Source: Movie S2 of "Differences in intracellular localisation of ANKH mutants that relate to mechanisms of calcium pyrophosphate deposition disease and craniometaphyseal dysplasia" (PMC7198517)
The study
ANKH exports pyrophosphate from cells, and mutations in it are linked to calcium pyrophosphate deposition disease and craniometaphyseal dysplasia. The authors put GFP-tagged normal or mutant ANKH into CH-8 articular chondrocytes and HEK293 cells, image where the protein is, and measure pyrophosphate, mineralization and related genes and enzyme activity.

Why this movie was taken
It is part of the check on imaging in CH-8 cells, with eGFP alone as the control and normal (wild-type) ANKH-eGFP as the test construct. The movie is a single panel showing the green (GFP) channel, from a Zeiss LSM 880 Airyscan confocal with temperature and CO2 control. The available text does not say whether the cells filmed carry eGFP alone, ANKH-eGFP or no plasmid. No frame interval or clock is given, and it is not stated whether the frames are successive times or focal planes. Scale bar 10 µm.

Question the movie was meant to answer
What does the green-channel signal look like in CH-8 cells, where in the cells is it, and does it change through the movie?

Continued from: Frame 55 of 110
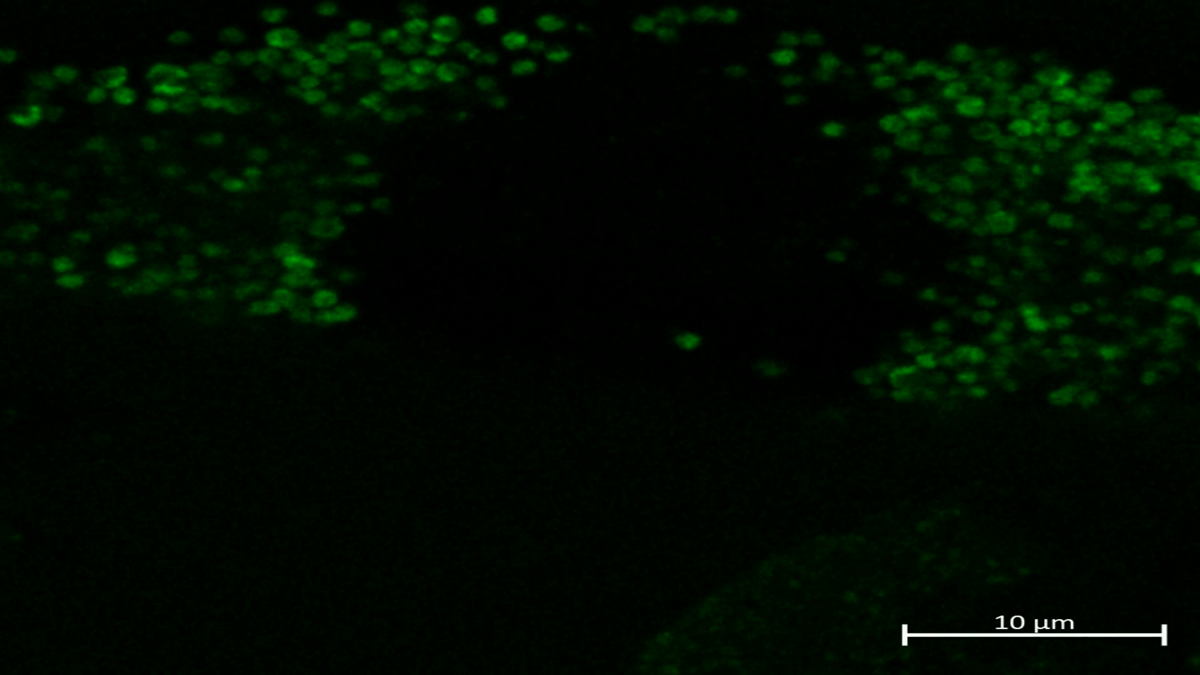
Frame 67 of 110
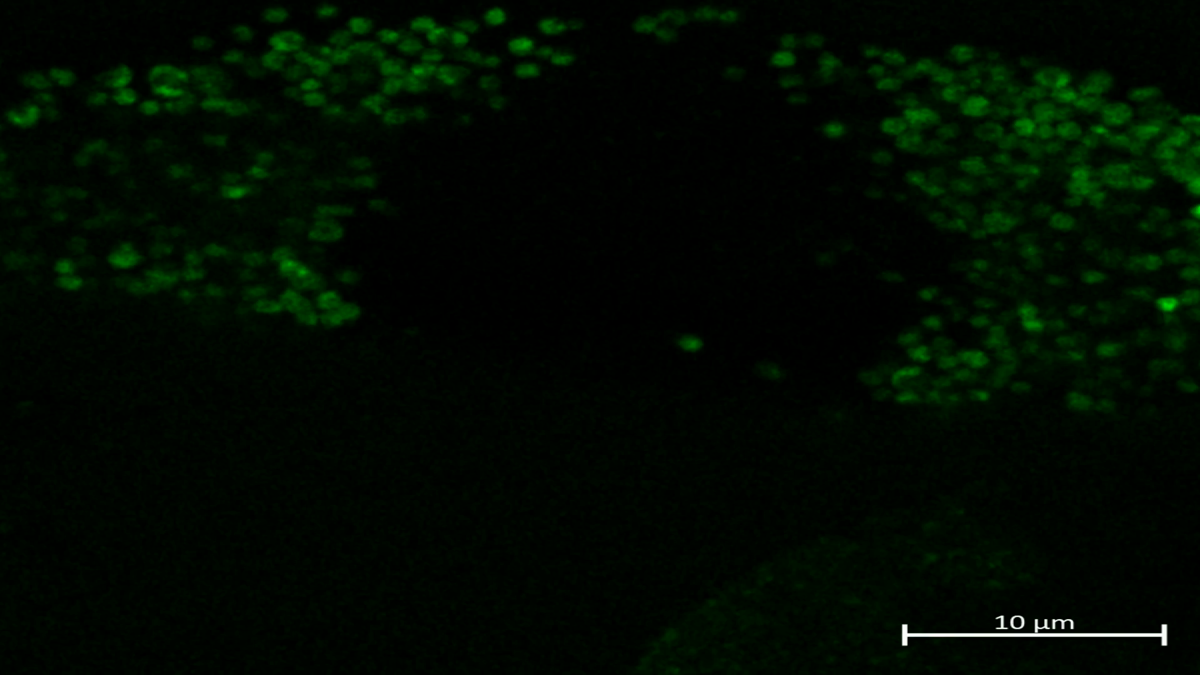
One fluorescent body now appears to travel rather than jostle. An unusually bright body comes into view at the outer edge of the crowded cytoplasm, then in the next recorded image a similar body lies about 1.2 µm further in, toward the nucleus. If it is the same organelle, this is the clearest candidate so far for a motor-driven run, probably along a microtubule, though two positions cannot prove directed transport. A second bright body now appears at the same edge. Both may outshine their neighbours because they came from cytoplasm outside the scanned area and were bleached less: the traveller is about as bright as the isolated bodies were at the start. More fluorescent material per body could also explain it.

The resident bodies move unevenly in the same two steps: a group at the cell's lower edge shifts about 0.5 µm, while the isolated pair moves about 0.1 µm. The larger body keeps its arc. Across the nucleus, one body about 1.5 µm wide shows a rim and darker centre, so fluorescent material probably lies at its limiting membrane. The signal remains vesicular.

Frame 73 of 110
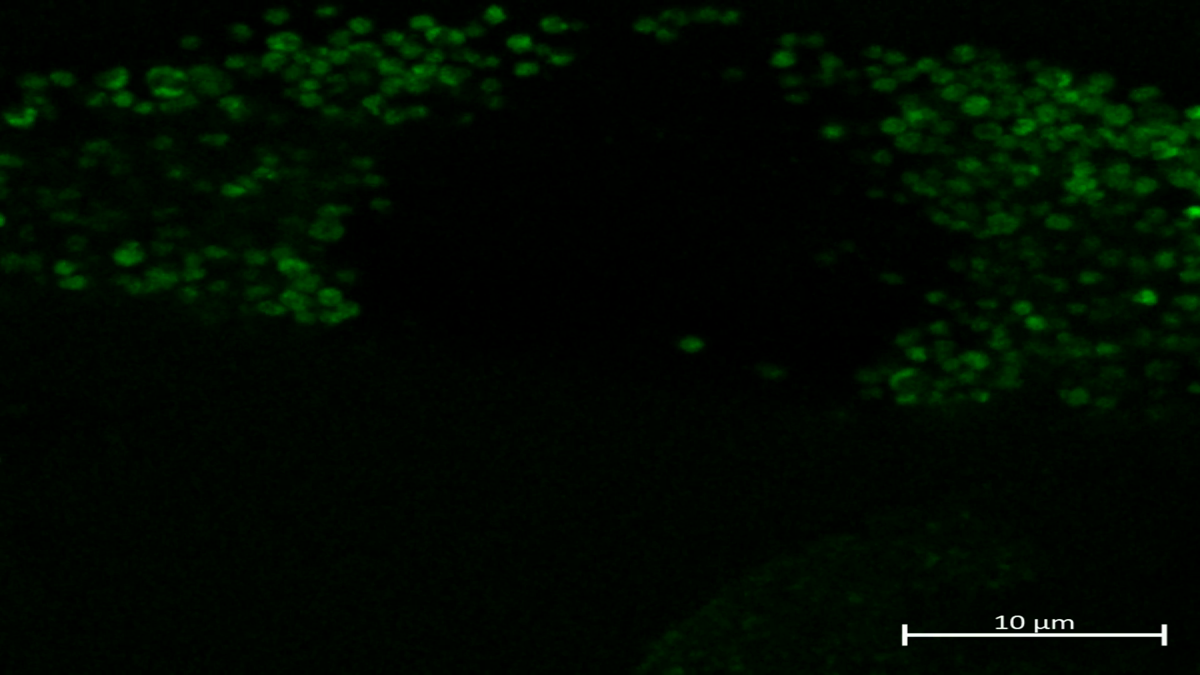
The bright body that entered from the outer edge of the crowded cytoplasm probably keeps travelling inward. It now lies about 0.9 µm closer to the nucleus, in line with its earlier 1.2 µm step. A third position in the same direction strengthens the case for a motor-driven run, most likely along a microtubule, while its neighbours mostly shift only a few tenths of a micrometre and the isolated pair barely moves.

This body has lost more than a quarter of its peak brightness in one step, while the residents lost only about 5%. Arrival unbleached from cytoplasm outside the scanned area explains part of that, but even the residents lost less in their first step, so the body probably also moved in depth. The second bright body, only partly visible at the outer edge before, stays there and is now more fully in view.

Nearby, two touching bodies now resolve clearly as separate, having parted by about 0.2 µm, so they had been in contact rather than fused. The larger body keeps its arc, with no sign of rupture. The signal remains vesicular, leaving the nucleus dark.

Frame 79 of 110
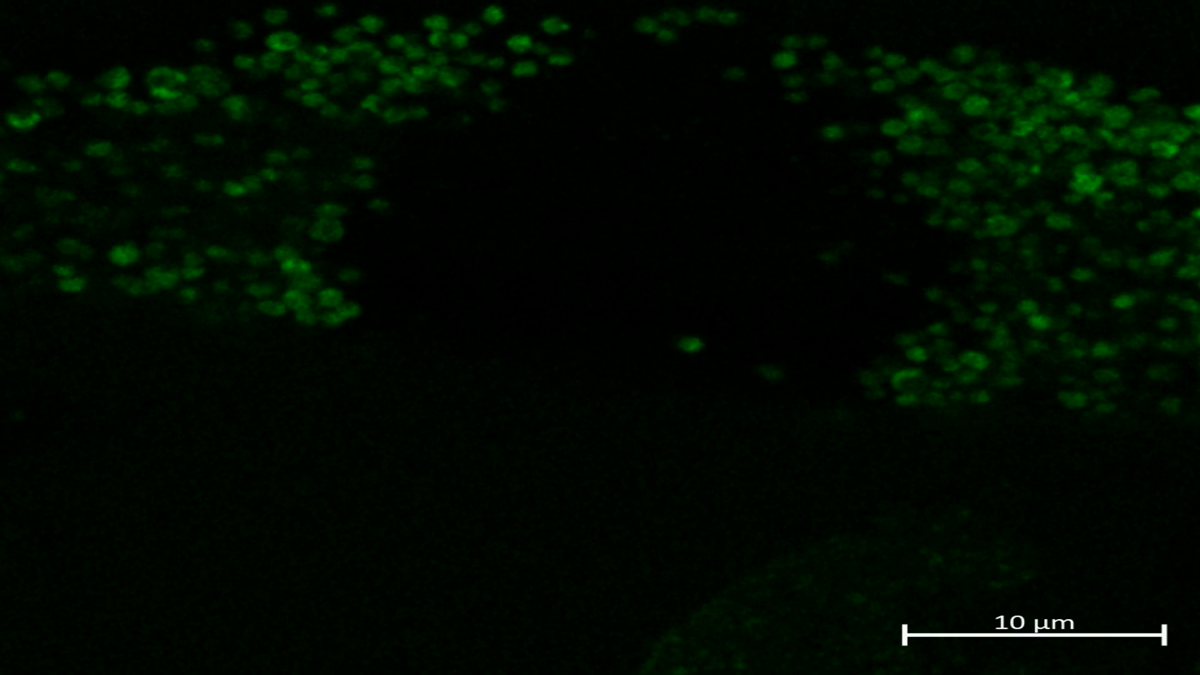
The travelling body probably continues inward. After another stretch of held images, a body lies about 1 µm further on, still toward the nucleus but turned by roughly 40 degrees from the earlier steps. Nothing lay there before and nothing remains at the old position, so it is probably the same organelle. It has then gone about 3 µm, whereas most neighbours shift only a few tenths of a micrometre and the isolated pair hardly moves. That persistence favours motor-driven transport over random jostling. In other cells, dynein drives most long inward endosome movements [PMC3167862], and a turn could mark a switch of microtubule; neither is shown here.

The body is still among the brighter ones but has lost about a third of its peak in this step, against about 5% for the residents. Bleaching alone is therefore unlikely, and a change in depth probably contributes. The second bright body remains at the outer edge, dimmer and cut off by the scanned border.

Elsewhere, an upright clump becomes more compact as its members move closer or overlap in depth, without demonstrable fusion. The signal remains vesicular and the nucleus dark.

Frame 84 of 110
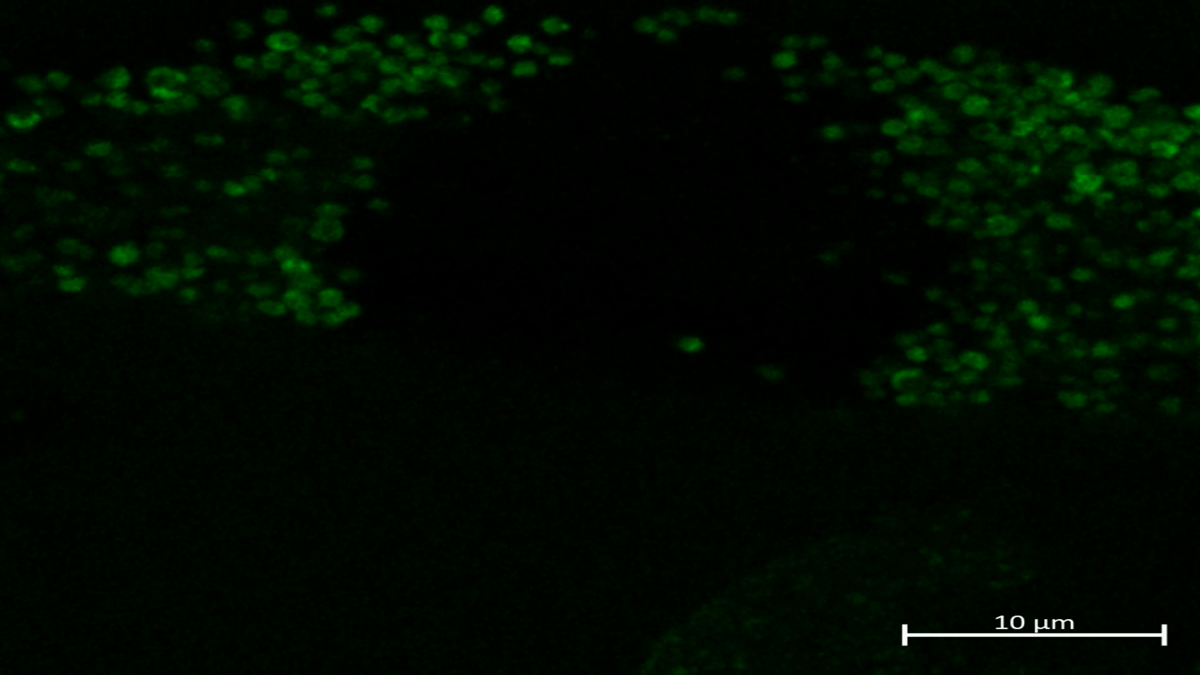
The fluorescent bodies did not visibly change over this interval: those in the crowded cytoplasm on both sides of the probable nucleus, the isolated pair and the neighbouring cell's faint puncta all keep their positions, outlines and brightness. Because these organelles moved unevenly at every earlier step between recorded images, this is probably one image held again rather than a pause in their motion.

The interval therefore cannot show whether the body that seemed to travel inward has stopped, and it neither supports nor weakens the case for motor-driven transport. The absence of further dimming is likewise uninformative about bleaching. The signal remains in separate cytoplasmic bodies, with the nucleus dark and no plasma-membrane outline.

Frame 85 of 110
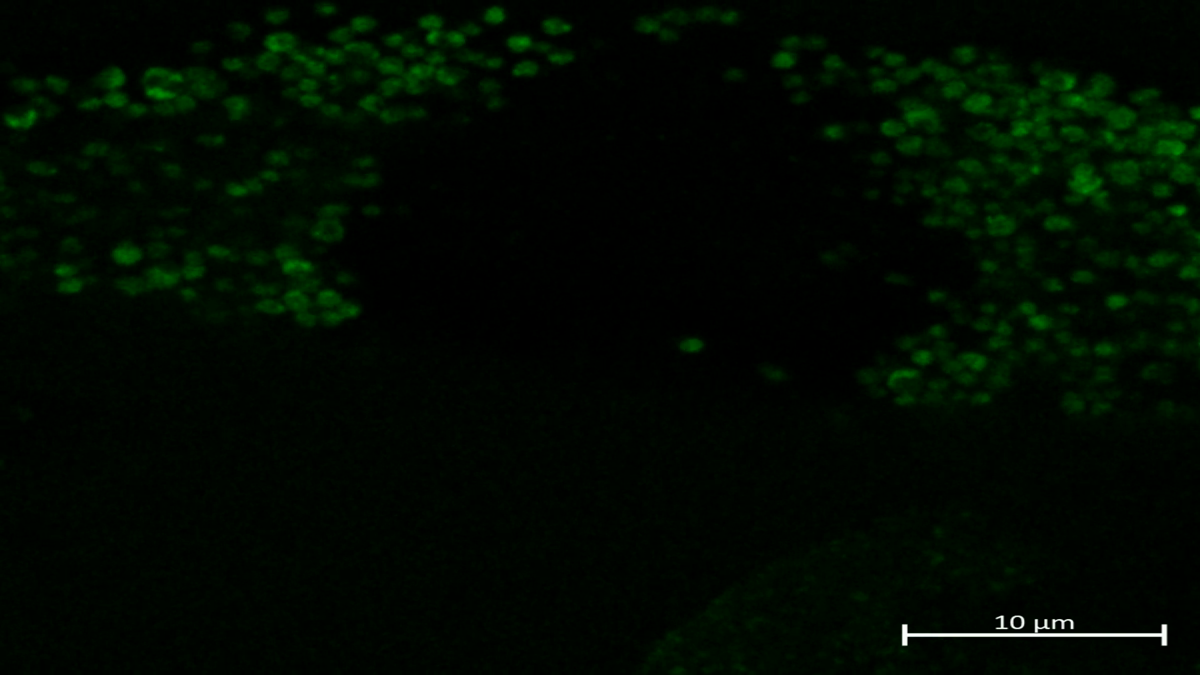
A new image arrives, and the fluorescent bodies have again moved by unequal amounts, so the stillness before it was a held image. A small bright body, probably the one that had stayed at the outer edge of the crowded cytoplasm over several recorded images, now lies about 0.7 µm further in. If it is the same organelle, it is another candidate for inward delivery, possibly by dynein along a microtubule, but one step after a wait cannot establish that. Its brightness again fits arrival from unbleached, unscanned cytoplasm, or simply more fluorescent material. The earlier traveller probably moves inward only about 0.25 µm: the nearest body is as bright as it was and stands alone there, so its run has slowed.

Most residents move 0.3 µm or less, and the isolated pair less than 0.1 µm. Close to the nuclear side, an irregular clump now appears as an arc over a paler centre, compatible with a bright-rimmed body turning into view or overlapping bodies shifting. The larger body keeps its arc. No fusion is evident, and the signal remains vesicular.

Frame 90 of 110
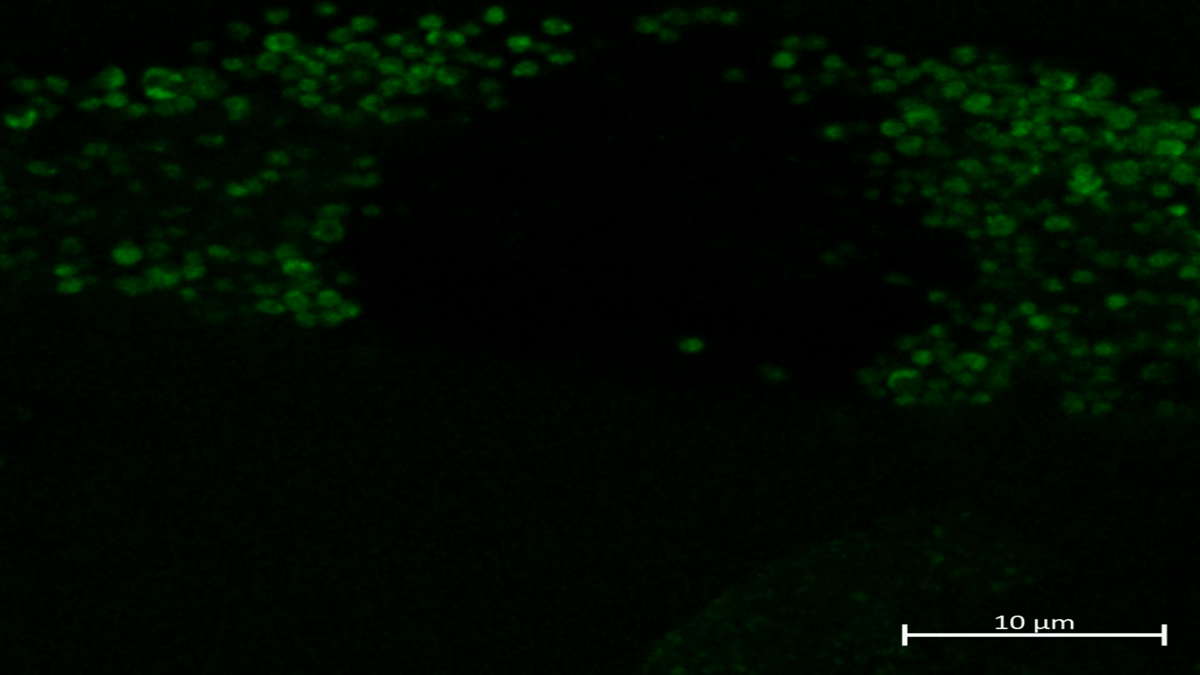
The fluorescent bodies did not visibly change over this interval. The small bright body near the outer edge of the crowded cytoplasm, the arc-shaped one close to the nuclear side, the larger body with its arc, the isolated pair and the neighbouring cell's faint puncta all keep their positions, outlines and brightness. Since these organelles have shifted unevenly at each new recorded image, this is probably the last image held over several video frames rather than a pause in their movement.

The interval therefore cannot show whether the small bright body continues inward, which is what would separate motor-driven delivery from a single chance displacement, nor whether it dims as a newly arrived, unbleached organelle would. The signal stays in separate cytoplasmic bodies, with the nucleus dark and no continuous plasma-membrane outline.

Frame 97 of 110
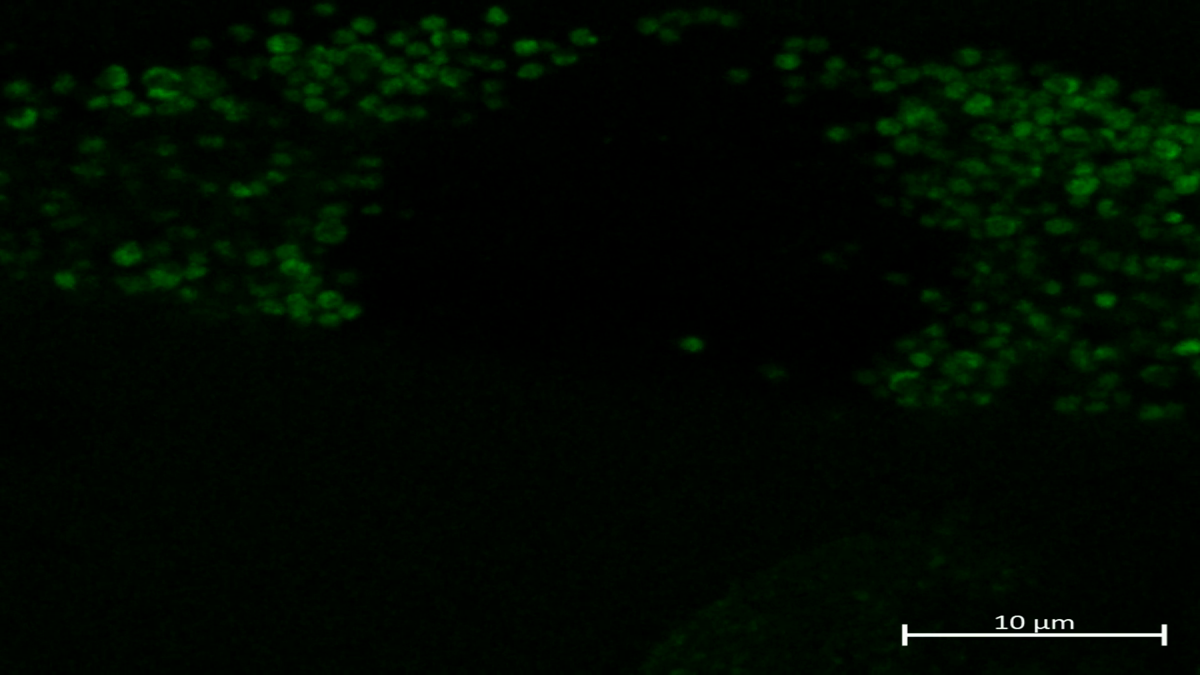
The fluorescent bodies take two more uneven steps, and one beside the nucleus now makes a plausible run. At the tip of the group across the nucleus, it moves about 0.4 µm and then roughly 0.7 µm in a similar direction along the nuclear margin, while its closest neighbours shift about 0.3 µm or less and the single body at the nuclear border barely moves. That suggests motor-driven transport, though two steps remain thin evidence.

The small bright body at the outer edge moves about 0.3 µm and then 0.1 µm, less than half of it inward, so sustained inward delivery looks less likely; it has stalled or was merely displaced. The earlier traveller creeps inward by about 0.2 µm per step without dimming, so it too makes no further long step. A new bright body appears at the same edge and enters further, again fitting arrival from unscanned cytoplasm.

Across the nucleus, two touching bodies are replaced by one, and a clump nearer the outer edge becomes rounder. Either could be fusion, but overlap or focus explains both. The signal remains vesicular.

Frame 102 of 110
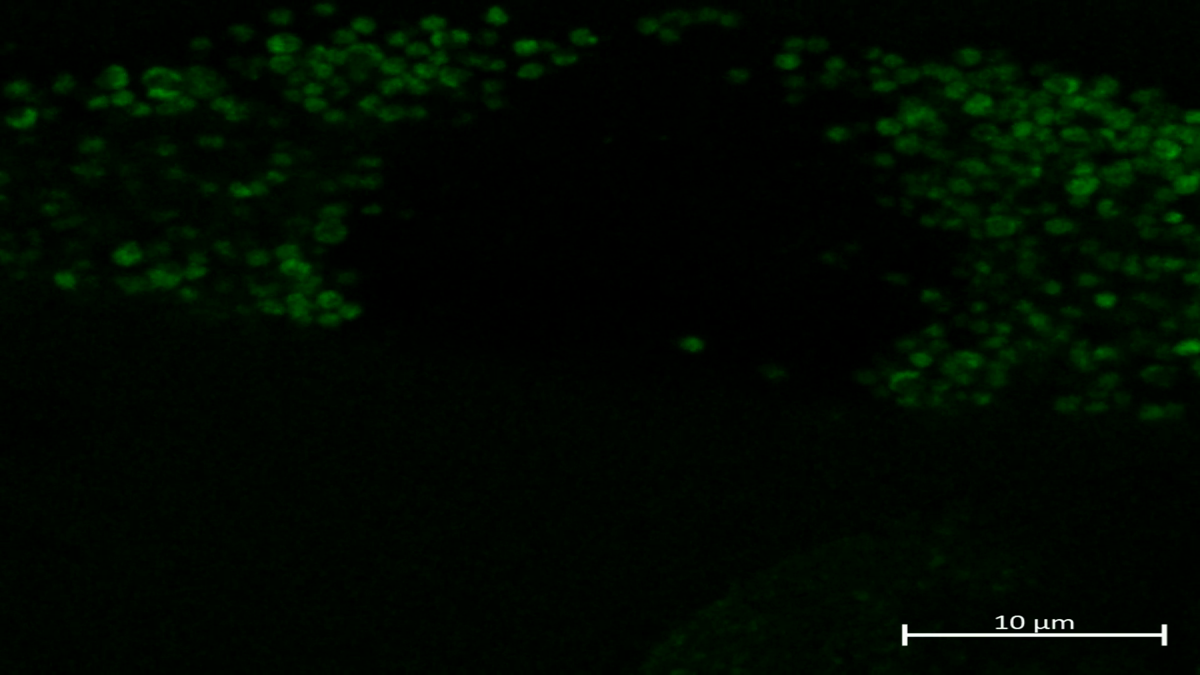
The fluorescent bodies did not visibly change over this interval. The body that seemed to run along the nuclear margin, the newly arrived bright one at the outer edge of the crowded cytoplasm, the larger body with its arc, the single body at the nuclear border and the neighbouring cell's faint puncta all keep their positions, outlines and brightness. Because these organelles moved unevenly at each earlier step between recorded images, this is probably one image held again rather than a pause in transport.

The interval therefore cannot show whether the run beside the nucleus continues, or whether the new arrival dims as an unbleached organelle would. It also leaves open whether the two touching bodies replaced by one across the nucleus had fused or merely overlapped, since only their later separation or continued unity could help decide. The signal stays in discrete cytoplasmic bodies, with the nucleus dark and no continuous plasma-membrane outline.

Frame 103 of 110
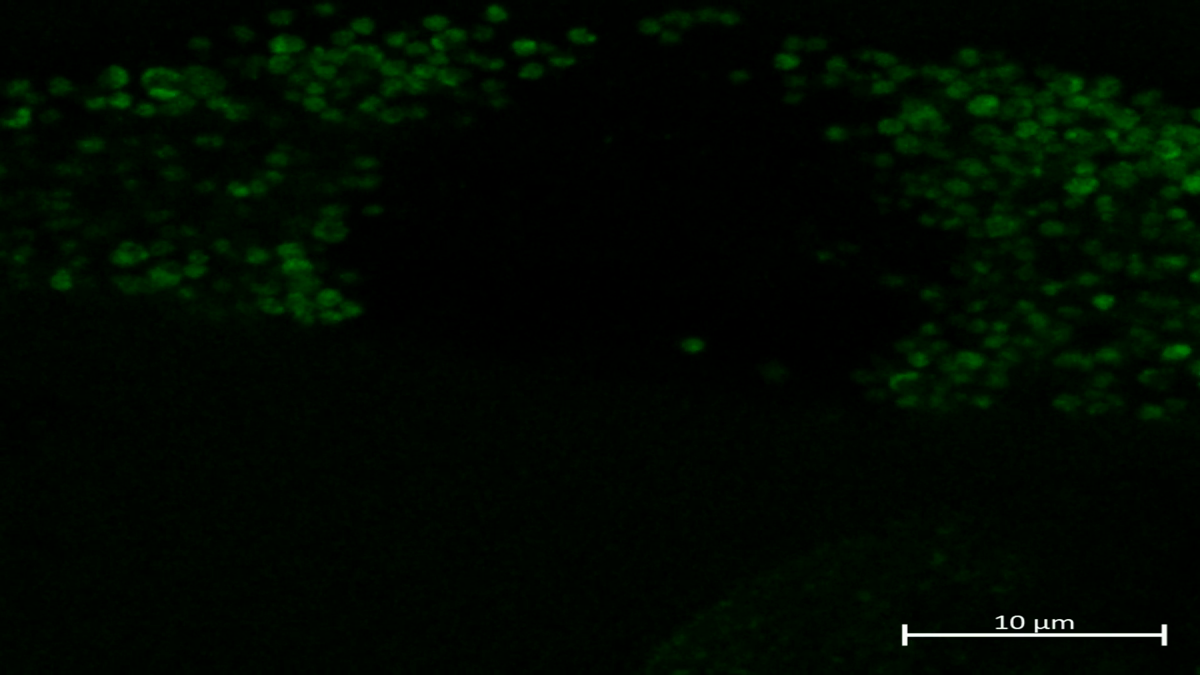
The fluorescent bodies take another uneven step as a new image arrives, confirming that the stillness before it was a held image. The bright body that entered at the outer edge of the crowded cytoplasm moves about 0.45 µm further in and stays bright. Its continued inward motion fits motor-driven delivery, possibly by dynein, though the step is no longer than some local jostling. The body suspected of running along the nuclear margin now barely moves, so that run has probably paused, or was only a brief displacement.

Most residents shift 0.3 µm or less, and the single body at the nuclear border about 0.1 µm. Near the cell's lower edge, an irregular clump gathers into a more compact bright body, through closer packing, overlap or focus rather than demonstrable fusion. The larger body beside it keeps its arc. Across the nucleus, another large body shows a clearer rim, so fluorescent material may again lie at its membrane. The signal remains vesicular and the nucleus dark.

